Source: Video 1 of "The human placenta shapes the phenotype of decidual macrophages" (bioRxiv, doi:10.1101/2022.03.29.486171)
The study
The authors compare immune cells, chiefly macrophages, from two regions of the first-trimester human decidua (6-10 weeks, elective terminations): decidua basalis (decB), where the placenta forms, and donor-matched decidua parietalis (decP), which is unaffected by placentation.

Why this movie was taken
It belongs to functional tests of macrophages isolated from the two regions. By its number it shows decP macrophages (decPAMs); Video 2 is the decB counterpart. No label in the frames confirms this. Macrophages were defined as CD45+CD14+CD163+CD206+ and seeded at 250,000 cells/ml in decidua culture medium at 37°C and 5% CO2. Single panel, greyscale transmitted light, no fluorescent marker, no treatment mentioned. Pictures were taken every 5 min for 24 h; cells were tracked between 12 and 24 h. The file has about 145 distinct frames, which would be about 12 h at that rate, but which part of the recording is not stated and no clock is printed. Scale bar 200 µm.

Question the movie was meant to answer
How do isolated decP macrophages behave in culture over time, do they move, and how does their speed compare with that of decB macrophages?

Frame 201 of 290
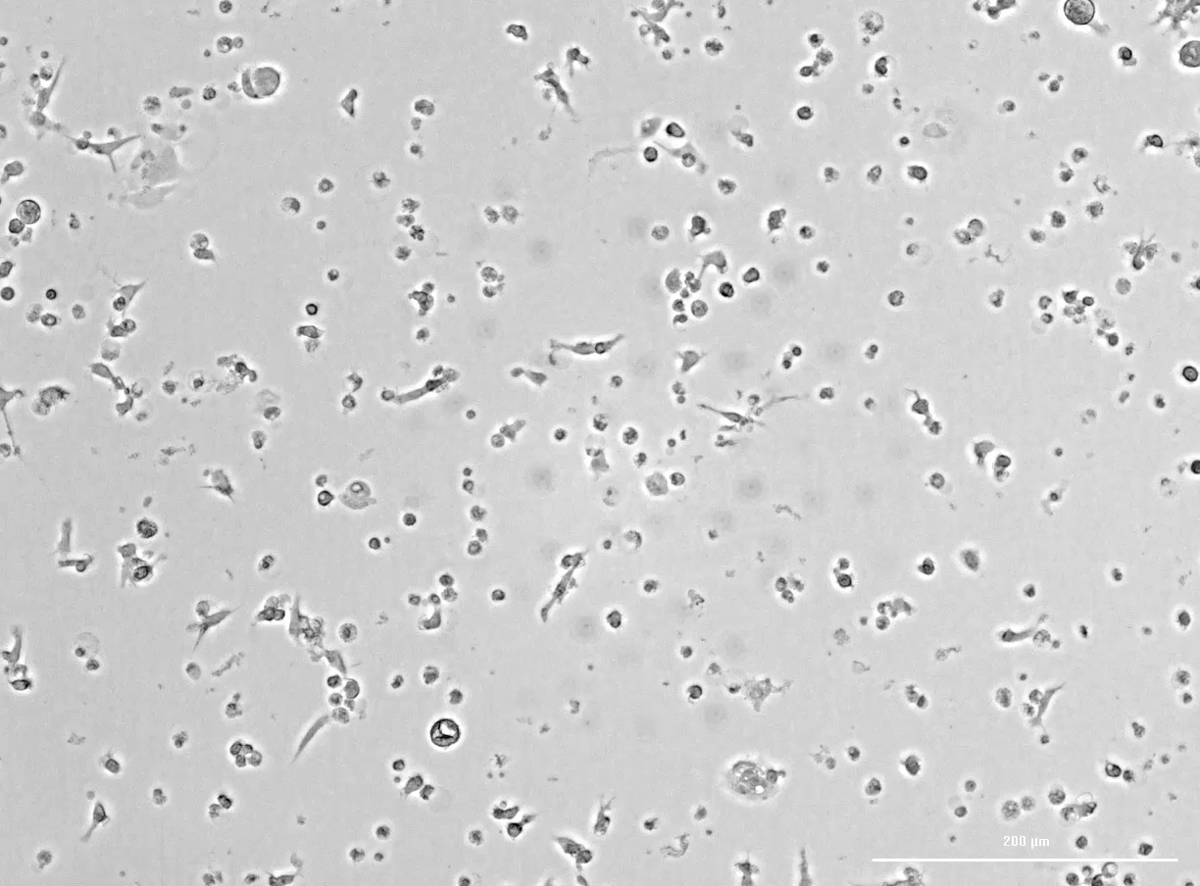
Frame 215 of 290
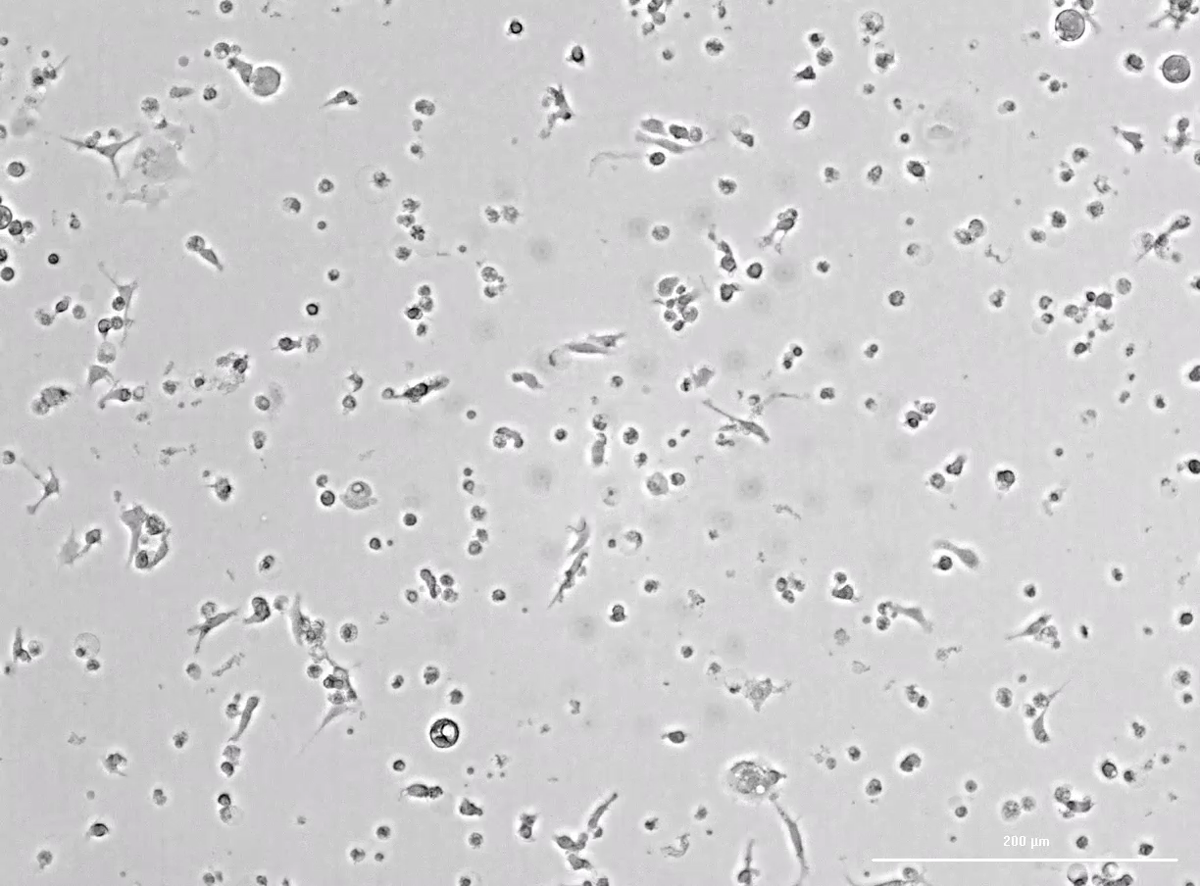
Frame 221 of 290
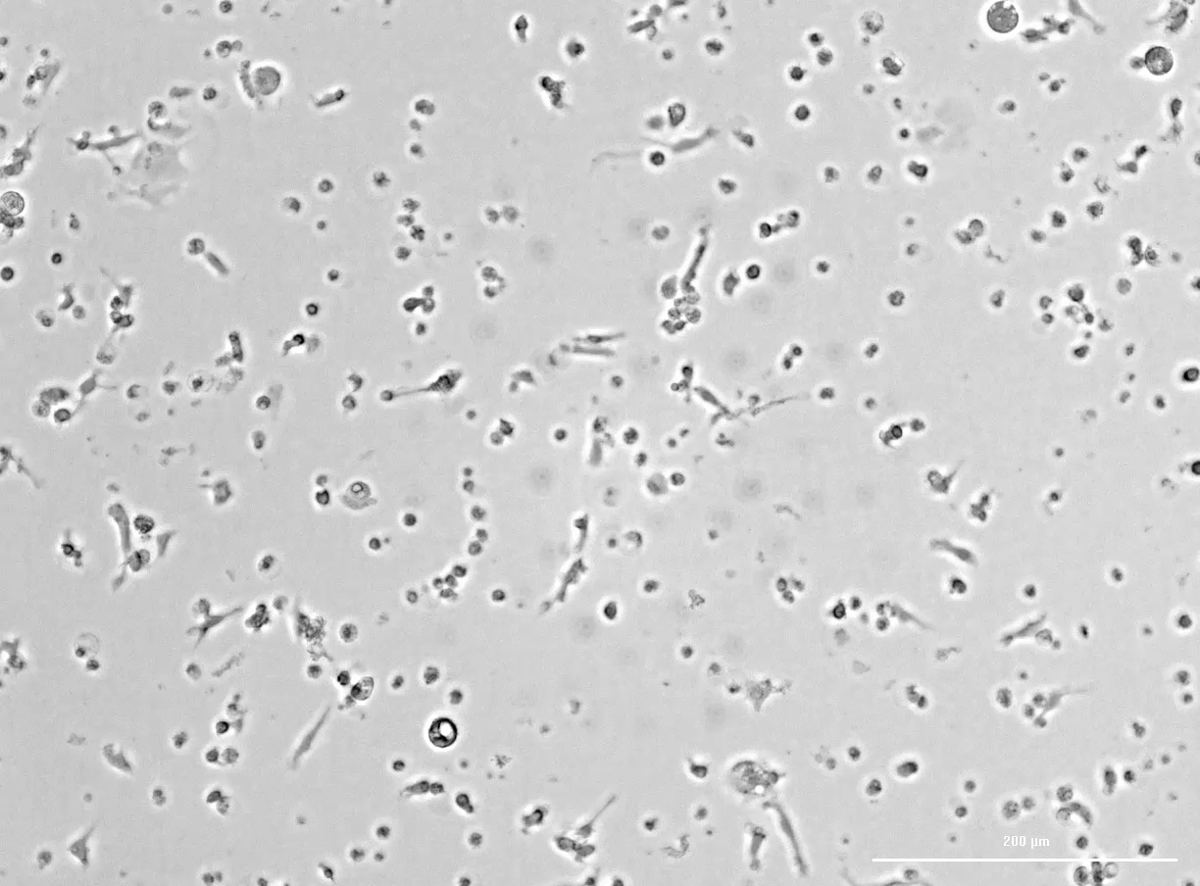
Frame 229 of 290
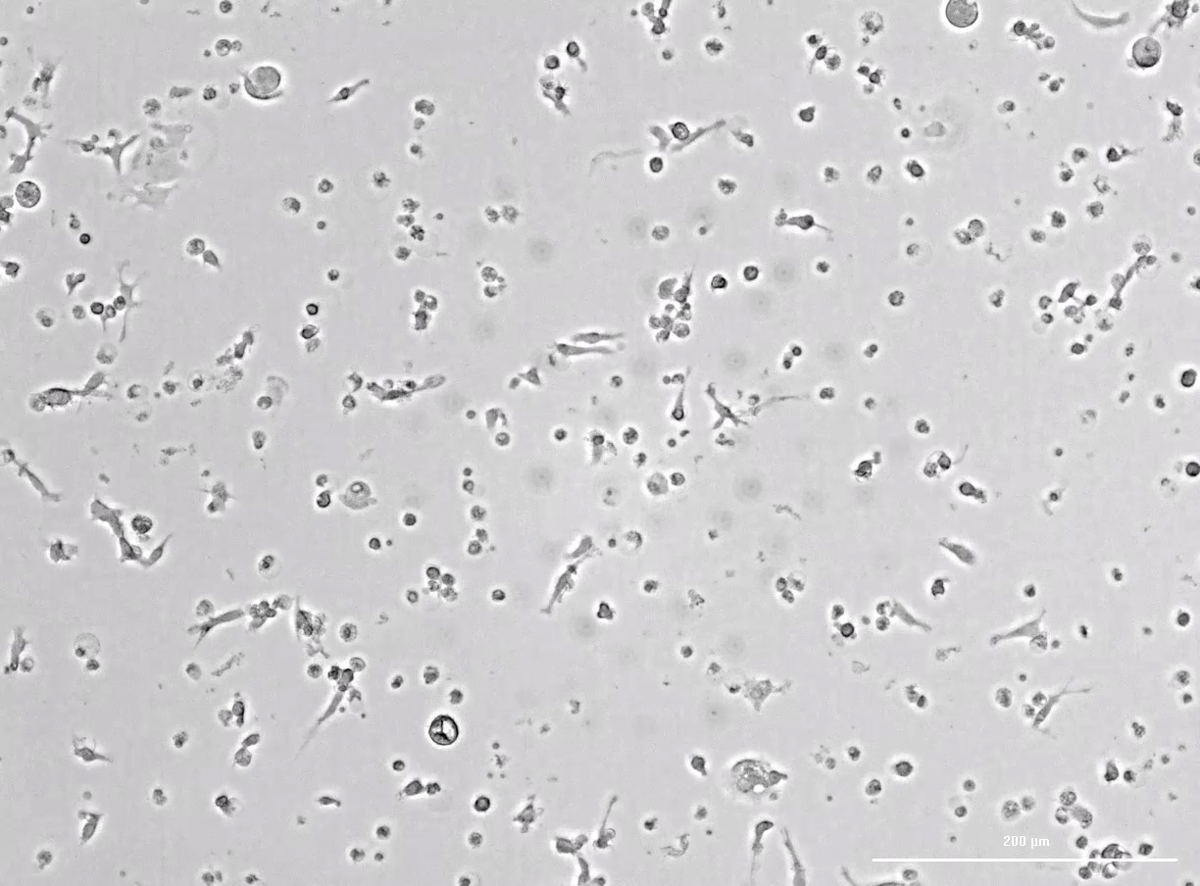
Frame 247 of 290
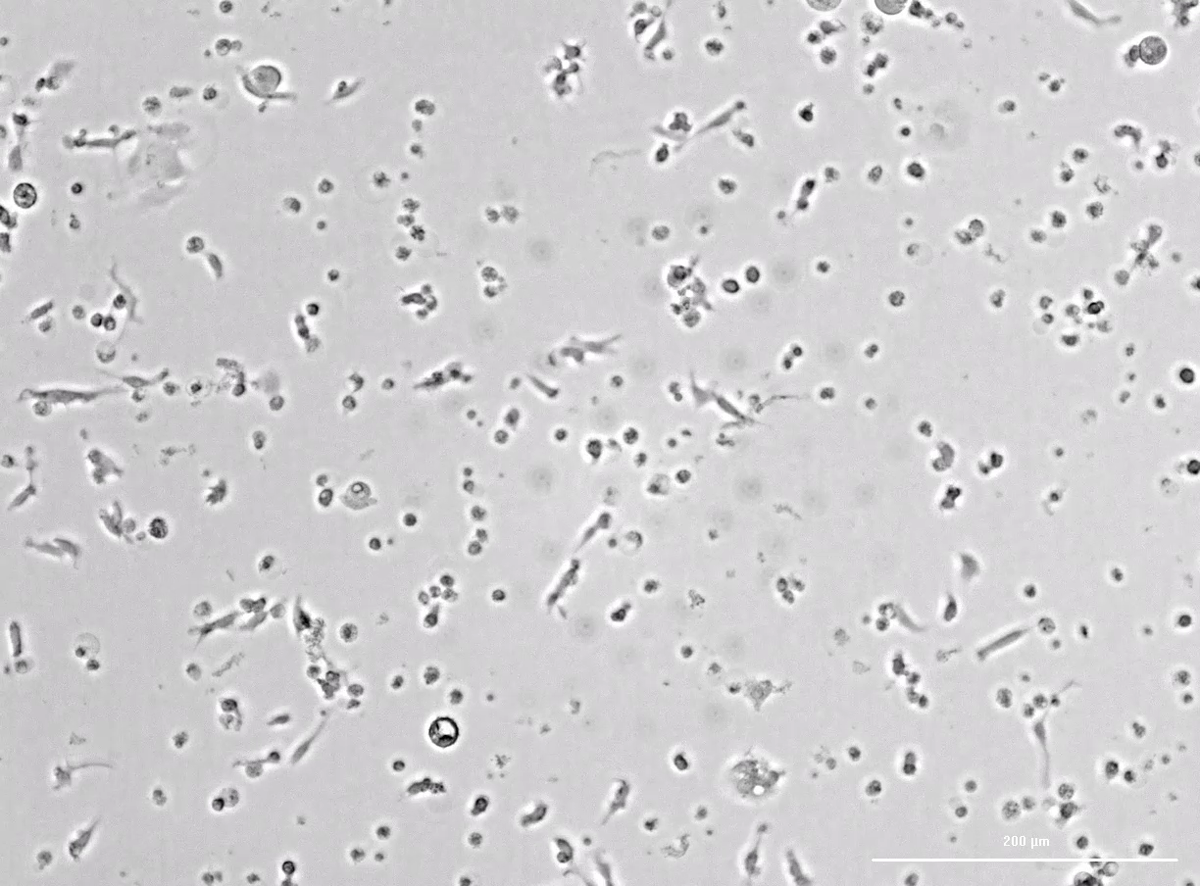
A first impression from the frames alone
A macrophage goes out and back along one line about every half hour. Seen, from the frame-by-frame notes: this tapered cell repeats trips of about 40 µm for eight cycles, while single-cell movement elsewhere looks irregular. Inference: competing fronts at opposite ends may take turns, or an elastic tether to the cluster may set a relaxation time. The cycle continued after its two round passengers were left behind, which argues against the load setting the rhythm. The fixed axis could also come from a track on the dish.

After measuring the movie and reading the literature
Macrophage shuttles along one line every half hour
In a dish of macrophages from the lining of the early-pregnancy womb, one stretched cell moved out from a clump and back along the same roughly 50 µm line eight times, at nearly even intervals of about half an hour.

What sets the rhythm is untested: the movie has no polarity marker, no inhibitor and only one such cell. What is seen is clear. At the lower end of a clump, one tapered macrophage stretches out along a line, turns and slides back, eight times in the last third of the movie.

Its outer turns come every 5-7 images, mean 5.86, n = 7 intervals, and the signal repeats at one, two and three cycles. At 5 min per image that is about 29 min; Methods and Fig. 5D support this interval, but the cell's speed would fit 10 min better. Focus, brightness and doubled frames do not carry the rhythm. The cell was chosen by eye, but one measure applied everywhere puts it first of 13,024 active tile-windows in both movies, and a line search agrees. Neither movie contains a second clear case.

The first reader missed that the shuttle begins near frame 145, less evenly, with round cells attached. Whether dropping them changed the rhythm cannot be told (p = 0.27).

A cell that often reverses mid-way would rarely be so even; one that turns only at two limits always is, and 0 of 8 detected reversals are mid-way. So evenness needs no inner clock, and confined end-to-end migration is the leading reading at about half. Against it, intervals do not follow path length (rho -0.17), with a weak non-significant link to waiting at the clump (rho 0.58, p = 0.17). With seven intervals and nearly constant path this decides little, and a timer remains possible. An elastic tether is unlikely: at 2 of 8 outer turns the tail stops short of the clump, yet the cell returns. In 4 of 8 returns, by eye, a thin process regrows outward before the body follows; in 1 it stays out; 3 are unclear. Why the axis and outer stop stay fixed is open.

The paper reports only tracks and mean speeds, and no supplement legend covers this experiment. The nearest known result is regular oscillation of single epithelial cells on printed lines; glioma cells and, in a review, dendritic cells in channels behave similarly. No report for decidual macrophages on a plain dish turned up in the searches made. This is one cell's tidy example of a known kind of motion.

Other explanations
1. Adhesive footprint or leftover process marks the line, about 20% (could also supply the fixed axis). For: same outer area before and after frame 197; process persists in 1 of 8 returns. Against: the published footprint case grows in period and amplitude, the outer limit here does not; no track visible.

2. Internal clock, about 15%. For: even intervals, no link to path length. Against: path hardly varied; earlier trips uneven (CV 0.28).

3. Elastic tether, about 5%. For: a trailing process reaches the clump at 211, 223, 245. Against: at 271 and 281 (2 of 8 outer turns) the tail stops well short, and the cell still returns.

4. Chance pick, or several cells taking turns, about 9%. For: chosen by eye; hidden in the clump. Against: top of 13,024 tile-windows; same shape reappears.

5. Artefact, <1%.

Passenger load setting the rhythm: cannot tell; 5.0 against 5.9 images, p = 0.27.

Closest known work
Nearest: PMC8257581 (passages opened), single MDCK cells oscillate regularly on printed lines, bouncing at virtual walls. Same: regular reversal at two limits. Differs: epithelial cell, printed line, growing period and amplitude. Left as new: one primary human decidual macrophage doing this without a printed line, beside a clump.

PMC3972233 (passages opened): glioma cells or nuclei oscillate on printed patterns. Differs: tumour cells, imposed shape.

PMC11062138 (passages opened): review; quasi-periodic motion set by lane length and reversal time, and periodic dendritic cells in microchannels, a related immune cell. Differs: lanes or channels.

PMC3522601 (passages opened): Schwann cell body follows its leading process and can reverse; no rhythm in the passages read.

PMC11687909 (passages opened): macrophage shape and motility; no oscillation in the passages read.

PMC7380942, PMC12392504: search abstracts only.

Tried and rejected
Focus, brightness or frame doubling as the source: rejected.

Second shuttle: 0 found. A rounder cell near (474,786) has lag-6 autocorrelation 0.63, higher than the target's 0.57 on its own measure, but the images show irregular wandering. So autocorrelation alone can mislead.

Field-wide or clump rhythm driving the cell: no lag-6 peak.

Automatic thin-process detector: failed its background control; values discarded. The process counts are by eye.

Interval against path or reach: no correlation, against travel-time control but underpowered.

In a check the Video 2 count against the target tile used the wrong reference tile; only the listed top values are used.

Speed check: 43 nm/s at 5 min exceeds the fastest cells in Fig. 5E (about 35); 21 nm/s at 10 min fits. Methods differ and outliers were removed there, so this counts mildly against the 5 min interval.

